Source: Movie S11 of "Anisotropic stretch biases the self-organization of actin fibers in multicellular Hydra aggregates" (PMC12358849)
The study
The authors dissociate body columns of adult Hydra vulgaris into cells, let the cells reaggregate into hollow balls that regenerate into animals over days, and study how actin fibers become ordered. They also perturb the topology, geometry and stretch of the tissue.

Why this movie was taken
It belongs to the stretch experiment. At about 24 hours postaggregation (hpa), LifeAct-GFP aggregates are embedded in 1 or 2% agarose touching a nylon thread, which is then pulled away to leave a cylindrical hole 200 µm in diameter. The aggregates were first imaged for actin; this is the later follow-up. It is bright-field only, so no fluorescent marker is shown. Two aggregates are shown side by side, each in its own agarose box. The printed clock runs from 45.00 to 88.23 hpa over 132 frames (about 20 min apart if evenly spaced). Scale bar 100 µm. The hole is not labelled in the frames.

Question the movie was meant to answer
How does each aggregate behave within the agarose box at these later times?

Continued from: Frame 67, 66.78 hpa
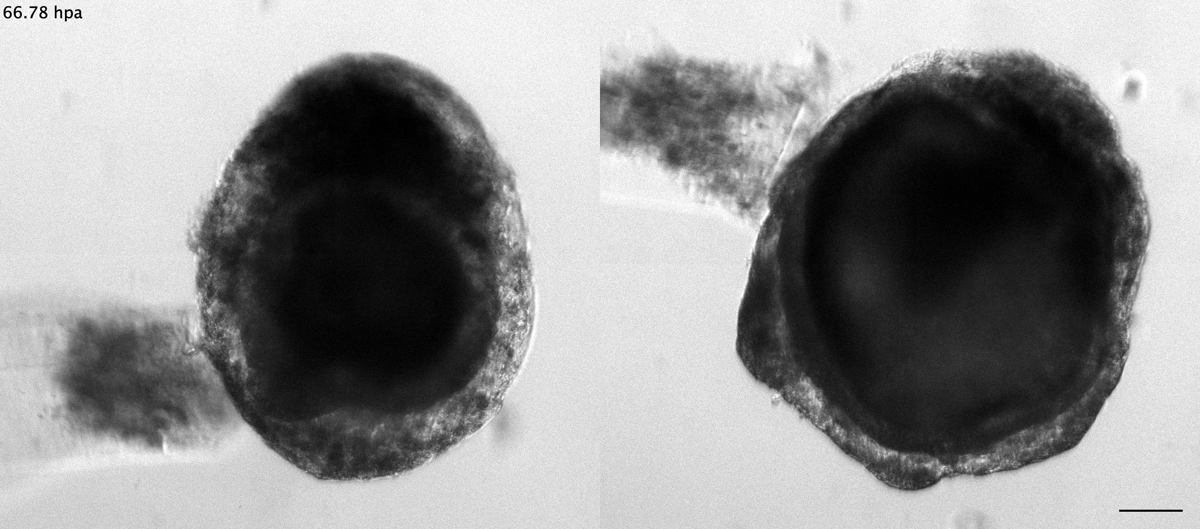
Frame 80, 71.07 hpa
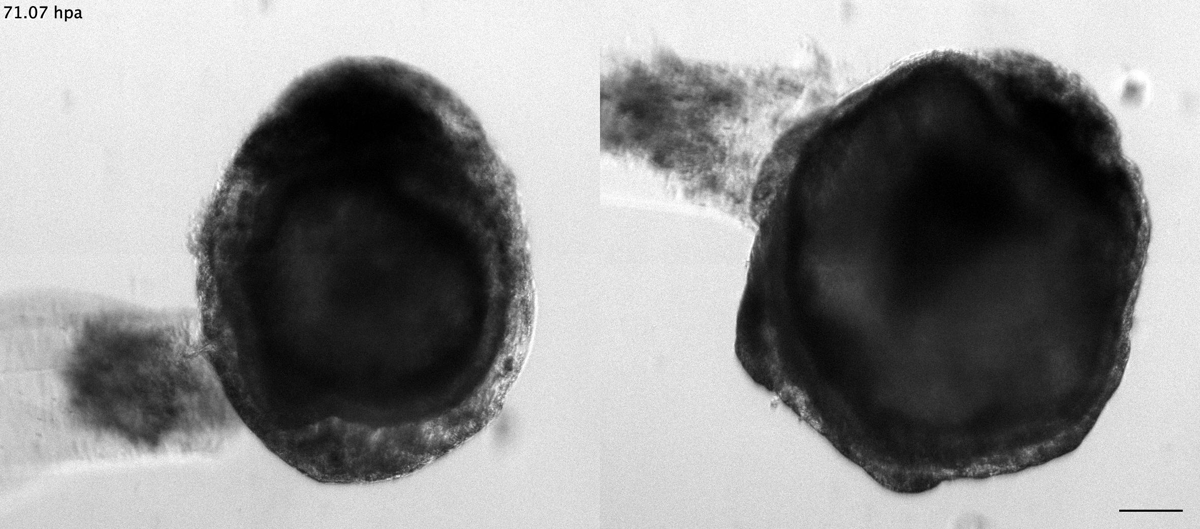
Both aggregates are refilling behind closed shells, so the smaller one has survived its second suspected rupture too. Its body widens from about 370 to 430 µm over 4.3 hours, and a thick, dark wall appears around an interior that passes more light, as osmotic filling of a lumen now free of its dense contents would produce. The shell also keeps contracting while slack: the body is squarish, then skewed at 69.75 hpa, rounder at 70.41, triangular at 70.74, and notched and flattened by 71.07 on the side facing the grainy gap. These reversals occur without clear volume loss, so uneven actomyosin contraction is likelier than leakage. It sends no bulge into its hole.

The larger aggregate widens from roughly 540 to 575 µm and closes most of its remaining gap. A low bulge, about 30–40 µm, appears at its hole mouth by 69.42 hpa, further supporting pressure-driven bulging once agarose contact returns. It does not simply persist: at 70.74 hpa it is flush and the pointed, angular body is briefly smoother and rounder, then by 71.07 the bulge and the point are back. A short contraction of the shell that returns fluid to the lumen would do this, so pumping has resumed. The bulge's edge is grainy, so some pushed debris may be included.

Neither shows tentacles yet.

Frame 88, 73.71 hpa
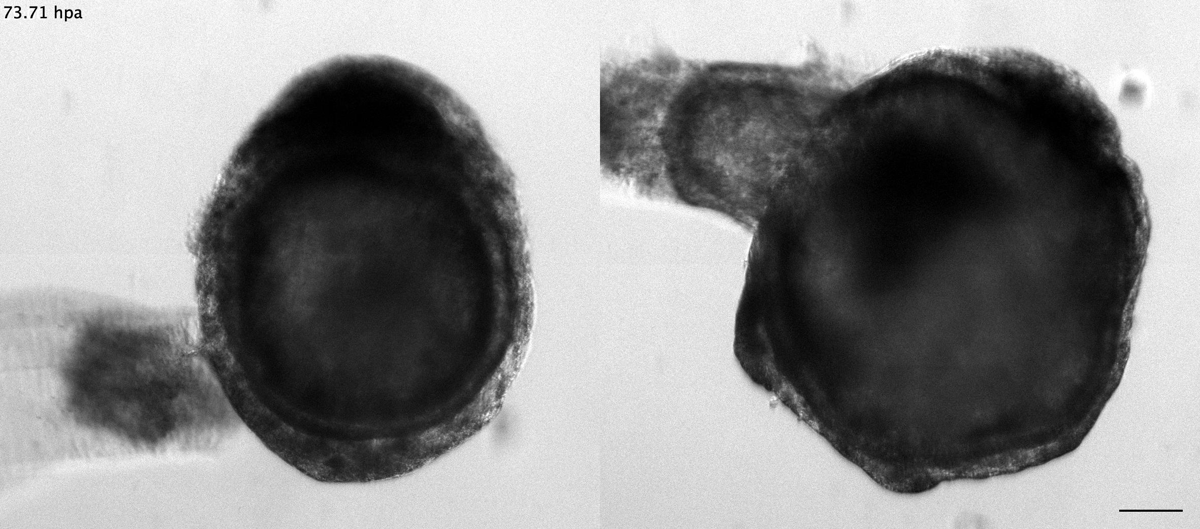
The larger aggregate now drives its unsupported patch of shell about as far into the hole as at its earlier maximum, and this time holds it there. The low bulge is tissue, not just debris: it grows fastest between 71.40 and 72.06 hpa, then more slowly, and by 73.71 stands about 145 µm beyond the hole mouth without a visible retreat. It nearly fills the hole's width and becomes blunt-ended, so the hole wall now probably limits sideways expansion. Its rim stays about 40 µm thick, with two dark bands that could be ectoderm and endoderm. An intact rim around a paler interior suggests a coherent pouch. Refilling against agarose probably supplies the pressure; sustained extension contrasts with the earlier pumping, perhaps because pressure outweighs contraction or the patch has become more compliant. Debris is crowded ahead of it.

The smaller aggregate keeps refilling slightly and contracting. At 72.39 hpa its body is pinched into a bell shape with a corner near the hole, yet it is round again by 72.72, then squarish, then round. That rapid recovery favours contraction over leakage. It makes no bulge.

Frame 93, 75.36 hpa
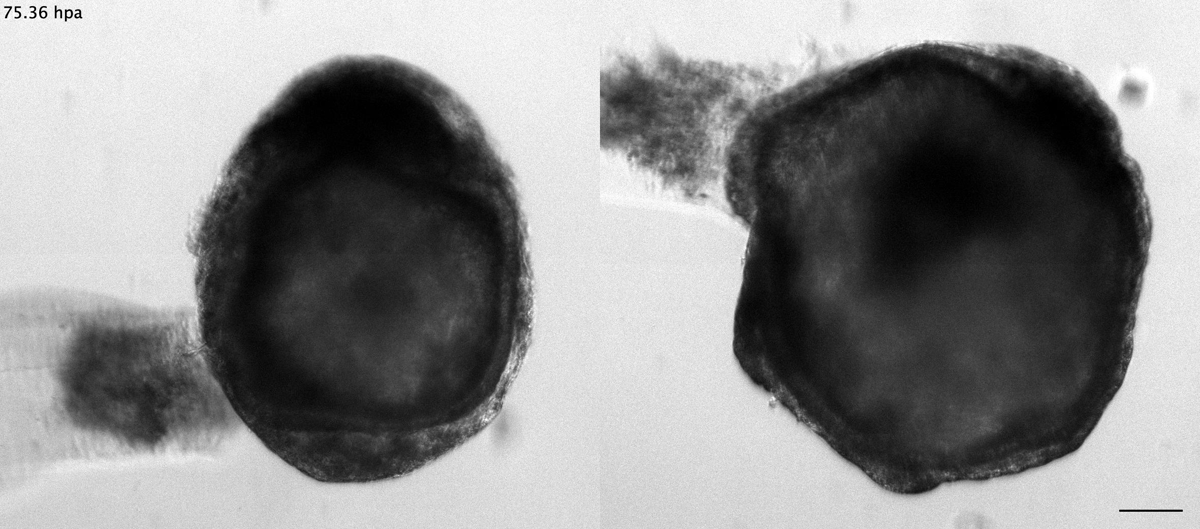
The larger aggregate returns to pumping its shell in and out of the hole, showing that the long extension had not permanently deformed this patch. By 74.04 hpa about 150 µm of dome has been drawn nearly flush within 20 minutes, while the body stays full and against its agarose, so rupture is unlikely. The dome then re-forms in steps, to roughly 65, 100 and 125 µm by 75.03, still with a thick continuous wall, before shortening to about 45 µm by 75.36. The fluid involved is only a few percent of the lumen, so actomyosin contraction, helped by elastic recoil, could move it. This weakens my suggestion of lasting softening at 73.71 hpa. Debris spreads back toward the retreating dome, probably drawn by fluid.

The smaller aggregate keeps contracting while underfilled: flattened at 74.37, round at 75.03, then angular with straight flanks at 75.36, without clear volume loss. Its interior passes slightly more light, but no bulge enters its hole.

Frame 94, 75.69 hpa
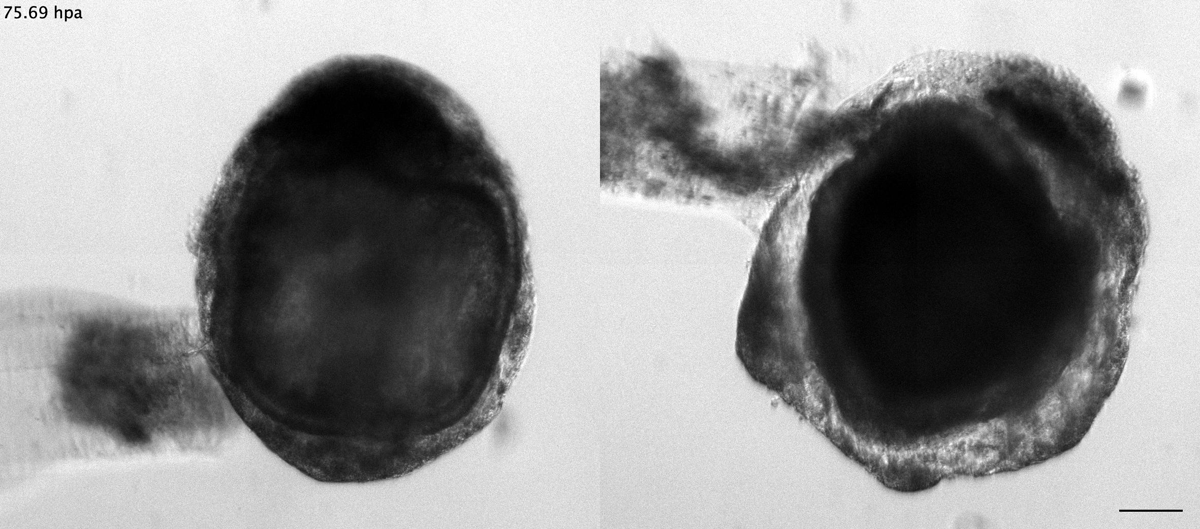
The larger aggregate collapses for a third time, about 12 hours after its second, most likely because its shell ruptured and vented lumen fluid. Within 20 minutes its body shrinks from roughly 625 by 690 µm to 475 by 545 µm, probably losing at least half its volume, and the dome disappears. The cavity keeps its outline. The body turns almost opaque, as expected when the same cells form a smaller, thicker shell around less fluid.

Debris in the hole is now gathered into a strand running through the mouth to the body's hole-facing flank. Inflowing fluid probably dragged it after the retreating tissue, but lumen contents escaping through a torn dome could look similar. A dense clump also lies on the flank away from the hole, so the rupture site stays unresolved.

The smaller aggregate changes from angular to broader and squarish, notched beneath its dense cap, again without volume loss, supporting reversible contraction.

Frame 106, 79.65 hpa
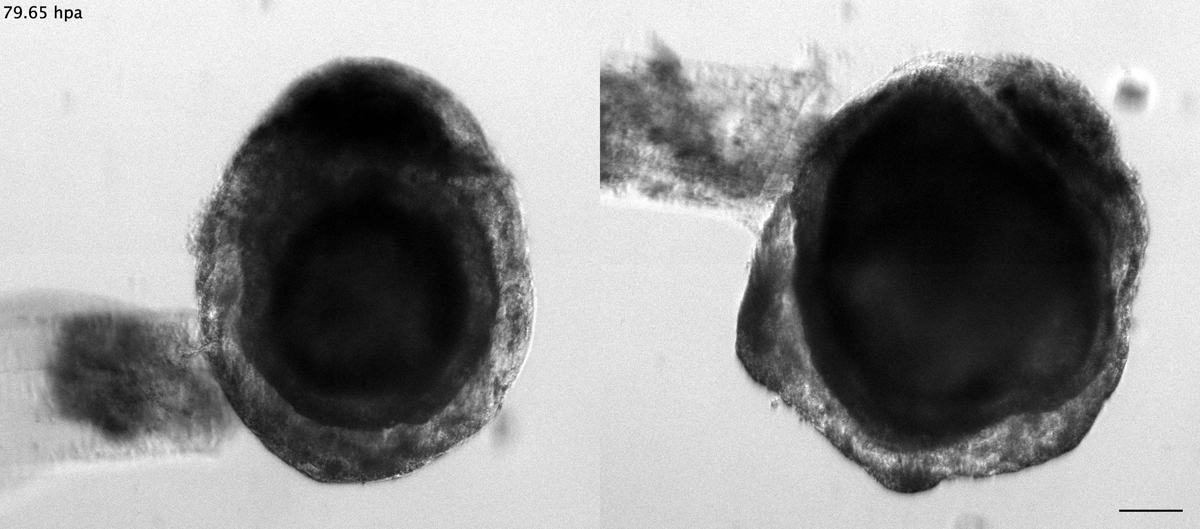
The smaller aggregate collapses a third time, about 11 hours after its second, most likely because its shell reopened and vented lumen fluid. At 77.01 hpa it is still full, with a very pale interior, but drawn to a corner on one side. By 77.34, within 20 minutes, it has shrunk from about 470 to 380 µm across, its core turns opaque, and grainy material fills the gap while the cavity keeps its outline. The distorted shape just before fits other Hydra spheroids, in which contraction of an inflated shell triggers rupture [PMC11925399], though similar distortions here passed without collapse. The body stays small for the next two hours, unlike its earlier reversible distortions. With no bulge in its hole, failure evidently does not require that unsupported patch to stretch. The debris in that hole, which crept outward by about 30 µm, is not drawn back this time, as expected if no bulge retreated from it. A paler outer layer now stands out around a dark core, possibly ectoderm over thickened endoderm. The core briefly clears on one side at 78.99 hpa, then darkens again, suggesting continued contraction.

The larger aggregate has evidently resealed and refills to about 490 by 590 µm, growing toward the hole mouth without a dome. The debris strand there breaks up as the body approaches, favouring loose material over a lasting tissue connection.

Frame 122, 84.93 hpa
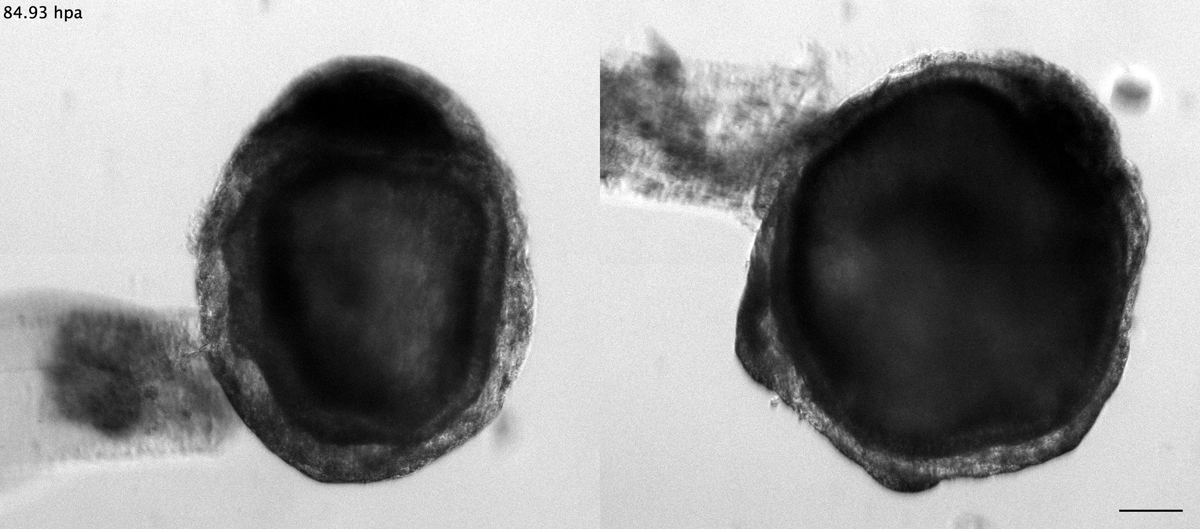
Both aggregates are refilling behind closed shells, so the smaller one has now survived a third suspected rupture. Its body widens from about 400 to 450 µm over 5.3 hours, and its opaque core becomes a dark ring around an interior that passes more light, as expected if osmotic water intake re-expands the lumen and thins the shell. The shell keeps contracting while slack: it is angular at 81.30 hpa, five-sided at 82.29 and pinched at its waist at 83.61. By 83.94 hpa the dark ring is tighter and nearly circular, but at 84.93 it is broad and squarish again, favouring uneven actomyosin contraction over leakage.

The larger aggregate widens from roughly 500 to 570 µm with little lengthening, closing much of its gap. Its pointed end persists to 83.61 hpa, is abruptly rounded at 83.94 without volume loss, then partly returns by 84.93. Such a quick, reversible change fits a brief contraction of the shell. Debris shifts in its hole, and from about 84.6 hpa a low, grainy bulge begins to show at the mouth, again only once the cavity is nearly filled. The smaller aggregate sends out no bulge. Neither shows tentacles.

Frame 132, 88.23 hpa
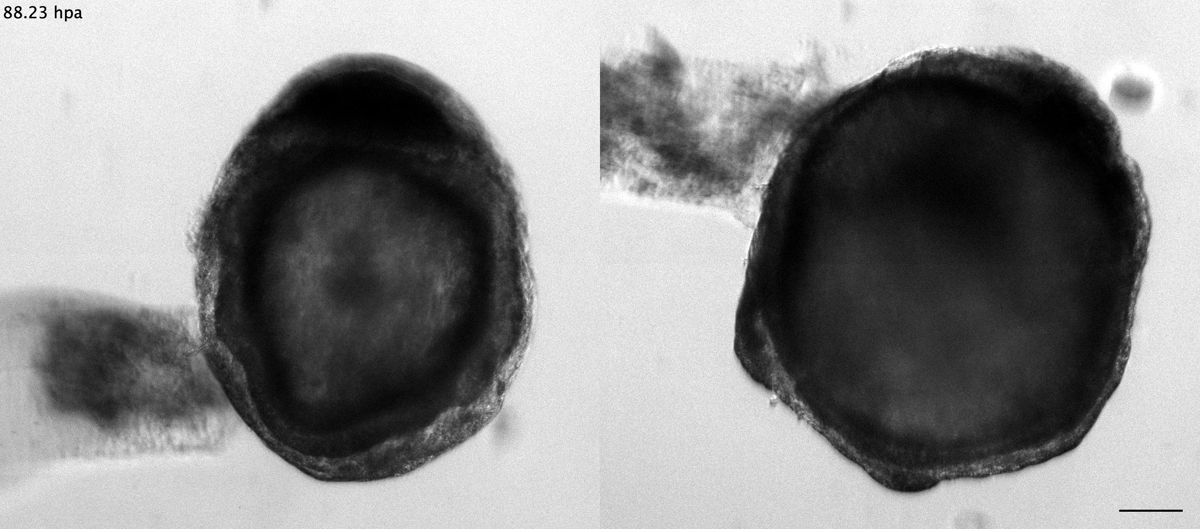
Both aggregates are still inside their boxes as the movie ends, closed, pressurised and contracting. In the larger one, refilling has closed most of the gap, and the low bulge at the hole mouth grows: from 85.26 to 87.57 hpa its inner border edges out by roughly 30–40 µm and grows paler there, as a thinning wall would, while the opposite shoulder of the body stays pointed. At 87.90 hpa the bulge is flush, a pale gap separates it from the debris, and the pointed end rounds in the same 20 minutes. The body is slightly broader, so contraction probably returned the fluid to the lumen, without rupture.

The smaller aggregate is round at 85.59 hpa, strongly pinched at 86.58 with a corner toward the hole, round again by 87.24, then tapered. Such recovery again favours uneven actomyosin contraction. Its interior passes more light, consistent with a thinning shell, but no bulge forms.

Neither shows tentacles, though opaque walls could hide internal patterning. In this study's bright-field movie of an aggregate free in water, tentacle-like buds appear by about 61 hpa and several tentacles by 65–69 hpa, so these boxed ones look delayed or prevented. Confinement is a likely reason, but that comparison is one animal with no matched control here.

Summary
Each aggregate behaves as a closed, contractile shell that fills, fails and reseals. Water probably enters the lumen osmotically, inflating the epithelium over hours until it presses on the agarose. The larger aggregate then pushes a walled dome into its hole and repeatedly draws it back (46.3–48.3, 55–63.5, 69.4–75.4 and 84.6–87.6 hpa), probably because lumen pressure and actomyosin contraction shuttle fluid through the unsupported patch. It collapses abruptly at 48.96, 63.81 and 75.69 hpa, losing roughly half its volume each time, most likely by rupture, and refills after each.

The smaller aggregate inflates from 45 hpa, sends out one bulge of about 80 µm (56.5–61.2 hpa), and collapses at 61.50, 66.78 and 77.34 hpa. At the second collapse the dense mass in its lumen disappears and a thick, opaque cap appears outside its far end. Between collapses its slack shell is pinched and rounds up again within tens of minutes to hours. The two aggregates fail independently. By 88.23 hpa both are refilling, with paler interiors and no visible tentacles. Tears, tissue layers and actin were not resolved.

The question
Both aggregates stay in their boxes to 88.23 hpa; neither escapes through its hole. The larger one repeatedly herniates when it nearly fills its cavity, by up to about 145 µm, and retracts either with its body still full (48.63, 70.74, 74.04 and 87.90 hpa) or in a collapse (63.81 and 75.69 hpa). The smaller one bulges clearly only around 58–61 hpa, then stays mostly underfilled and contracts within its cavity. The movie therefore answers the behavioural question clearly for these two aggregates. It answers the mechanism only partly: rupture, osmotic filling and contraction are inferred, and frames 20 minutes apart miss fast contractions. It cannot show whether stretch orders actin or sets the body axis. In the study's movie of one aggregate free in water, several tentacles are out by 65–69 hpa, so confinement may delay regeneration, but this needs matched controls.

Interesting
First, the smaller aggregate fails again at 66.78 and 77.34 hpa, at body sizes well below that of its first collapse and without a bulge. A poorly healed weak site is possible. So is contraction concentrating stress at a focus of the actin pattern, where ruptures form in regenerating Hydra fragments [PMC11925399], or an early mouth, which releases fluid at smaller expansions [PMC8664257]. Confidence in any one is low. Dye injected into the lumen, filmed every few seconds with LifeAct, would show whether tears recur at one place.

Second, the larger aggregate's dome returns nearly flush after extending about 145 µm, while the body rounds and presses slightly harder on the agarose. The patch is thus stretched cyclically and largely reversibly. I am confident of the reversal, less of its cause. Fast LifeAct and calcium imaging, with and without myosin inhibition, would separate contraction from passive recoil.

Third, ruptures may purge dead cells from the lumen. At 66.78 hpa the smaller aggregate's central mass vanishes in the same 20 minutes that the cap outside its end turns opaque, and its interior passes more light although the shell has shrunk, which wall thinning cannot explain. Confidence is moderate for this event and low for the other collapses, which leave the interior darker. Labelling dead cells and sectioning before and after collapse would test this.

